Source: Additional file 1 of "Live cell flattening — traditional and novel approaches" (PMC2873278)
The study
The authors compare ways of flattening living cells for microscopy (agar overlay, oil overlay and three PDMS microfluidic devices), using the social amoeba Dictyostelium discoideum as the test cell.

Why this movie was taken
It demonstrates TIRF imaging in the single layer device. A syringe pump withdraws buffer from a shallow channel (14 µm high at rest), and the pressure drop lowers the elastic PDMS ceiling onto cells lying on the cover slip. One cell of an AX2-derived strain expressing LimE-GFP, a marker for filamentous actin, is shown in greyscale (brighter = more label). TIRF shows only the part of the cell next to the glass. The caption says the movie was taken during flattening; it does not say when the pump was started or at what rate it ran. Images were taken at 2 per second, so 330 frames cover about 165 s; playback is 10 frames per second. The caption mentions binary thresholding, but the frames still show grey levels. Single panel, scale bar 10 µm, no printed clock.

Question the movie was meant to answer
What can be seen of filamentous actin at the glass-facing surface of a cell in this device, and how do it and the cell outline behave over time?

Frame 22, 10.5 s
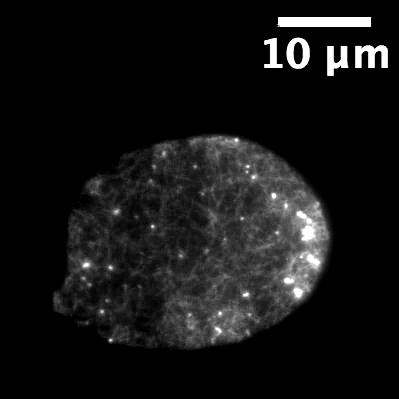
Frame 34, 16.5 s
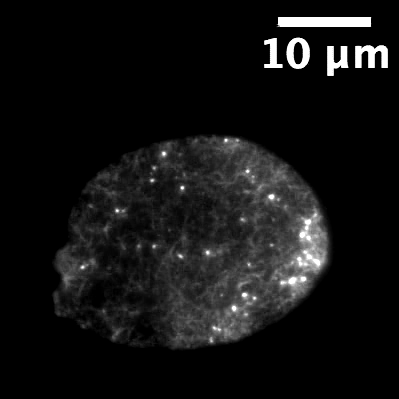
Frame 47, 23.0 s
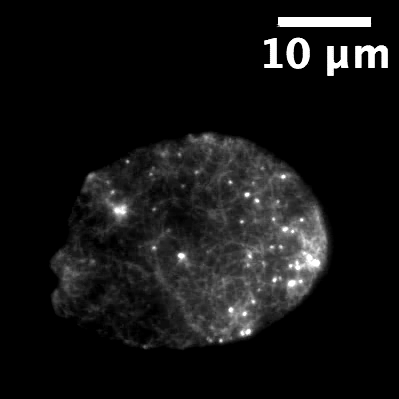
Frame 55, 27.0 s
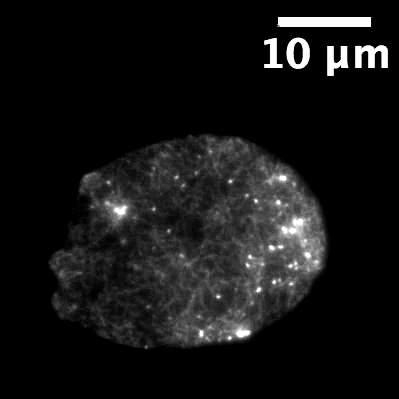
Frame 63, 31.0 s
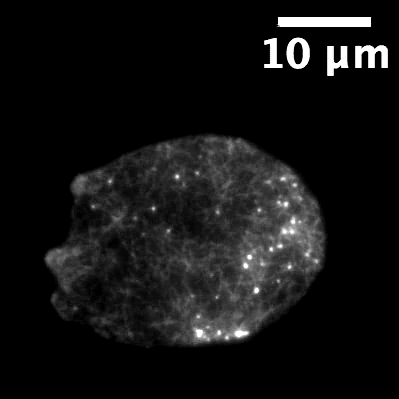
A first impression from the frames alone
A star of actin strands seems to recur or persist at one place and outlives its focus. Seen: a small star or knot of strands is visible at nearly the same place at 9-14 s and more hazily at 23-23.5 s. A focus lights there at 36-42 s, and star-like wisps remain at 44, 47 and 56-57.5 s, after the focus is gone, drifting about 1 µm toward the ragged end. The notes describe one focus fading to wisps but not the repeat visits or the roughly 15 s residue. Inference: the cortex may contain a long-lived node that repeatedly nucleates or gathers filaments, so a focus could leave structured cortex behind. Chance crossing of mesh strands is a real alternative, as the star is faint and the movie compressed.

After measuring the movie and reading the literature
Actin knot lingers, but probably by chance
Under one flattened amoeba, a denser knot of the actin mesh stays near one spot for about a minute and a bright dot comes and goes inside it, but its strands are replaced meanwhile and an ordinary fluctuating mesh can give a patch this long-lived.

The evidence is one site in one cell with one actin marker; cause could not be tested.

The glass-facing surface carries a fine actin mesh dotted with bright foci. The first reader thought a star of strands returned to, or stayed at, one interior place and outlived the focus that lit there.

Part is real. A knot with strands appears at 9.5-14.5 s, a haze near 23 s, a focus from about 28 to 47 s, wisps at 44-50 s and a cloud at 54-60 s. The cortex does not slide here. With puncta masked, the site is the densest of 28 interior maxima over 9-60 s and ordinary after 63 s. A dense patch is linked from 3 to 72 s, shifting 1.4 µm towards the ragged end.

One persisting star is not supported. Radial order, by a score of moderate sensitivity, is high only in brief windows and average before and after the focus (51st and 58th percentile). The fine strand pattern at one visit does not predict the next better than at random places. Density stays; strands turn over.

Lasting density is not clearly special. The mesh itself has memory: correlation 0.7 over 3 s, about 0.3 at 18-48 s. The site's 69 s is second of 502 patches. Random fields with short memory reach 69 s in 17% of runs, with a modest static part in 70%. The site was also chosen because it looked persistent.

Some numbers lean the other way. Of 118 foci lasting at least 10 s, 13 sit in dense mesh both before and after, about twice the 5.4% expected at the same places at random times. This site is one of them. So long foci and dense mesh are weakly linked. But only 2 of the 118 have high radial order before and after, and this site is not one. Across 210-265 events the mesh is barely denser near foci and about equally before as after. A clearer star around another focus at 111-115 s fades within about 5 s by eye.

The source paper says only that bundles are visible; Fig 6D shows apparently the same cell at one instant. Stars and asters in the basal cortex are known in HeLa cells (PMC5316839), mesh nodes in other mammalian cells (PMC5708734), and Dictyostelium ventral patches coincide with clathrin (PMC2851664).

Best reading, about 70%: a dense spot in an uneven, turning-over mesh with a focus that lit in it. A true node remains at about 12%, an organelle touching the cortex about 15%; both need more cells and markers.

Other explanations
1) Long-lived node that repeatedly gathers filaments (about 12%). For: top-ranked density, dense before and after the focus (88th and 91st percentile), long foci and dense mesh weakly linked (13 of 118 versus 5.4% expected). Against: strands not retained, radial order unremarkable before and after the focus, persistence reachable by chance. Nucleation itself untested: one marker.
2) A vacuole, nucleus or centrosome touching the cortex gives a dense rim beside a dark area (about 15%). For: dark discs abut the site at 9-12 and 36-44 s. Against: they change size and place. Not tested: no organelle marker.
3) Compression or display artefact (about 3%). For: blocky keyframes such as frames 31 and 91. Against: patch and focus span several keyframes.
4) Foci generally leave structured cortex behind: not supported. Mesh is +0.02 to +0.05 sd at 2-15 s before and 2-20 s after, sem about 0.02, n=210-265, alike before and after; 16 of 129 long foci have high radial order afterwards and 8 of 128 before, too few for a rule, and the difference was not tested further. Births within 0.5 µm of a vanished focus are raised (12.7 vs 5.4 per 1000 s at 2-10 vs 60-80 s), but this includes broken tracks and shared bright regions.

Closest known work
Nearest: PMC5316839 (opened by passages): vortices, stars and asters in the basal cortex of live HeLa cells, mainly Arp2/3 driven. Same: star-like strands from a centre, seen from below. Differs: cell type, super-resolution, many structures; here one faint site.
PMC5708734 (opened by passages): actin clusters acting as nodes joining cortical mesh strands, splitting and moving over seconds to tens of seconds, mammalian cells; the passages read do not describe return to one site.
PMC5070803 (opened by passages): DAAM1 nodes seed network recovery after latrunculin; drug-treated and cytoplasmic.
PMC2851664 (opened by passages): Dictyostelium LimE ventral surface; patches coincide with clathrin; basal network of bundled filaments. Same organism and marker; no stars in passages read.
PMC4758609 (opened by passages): oscillating foci at the periphery of the basal surface; not an interior star.
Left as new: only that, at one Dictyostelium site, dense mesh outlasts its strands and a focus; not shown to exceed chance.

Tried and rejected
First radial score failed its synthetic aster control; replaced by one that passes. Drift correction was unnecessary. First event average around foci used random places as null and suggested denser mesh before and after foci; with the same places at other times the effect shrank to a weak offset. Raw annulus ratio is raised up to about 90 s but does not mask puncta, so not used for duration. Not run, because no data exist: nucleator, myosin, organelle markers; other cells. Dark-disc rival not measured.

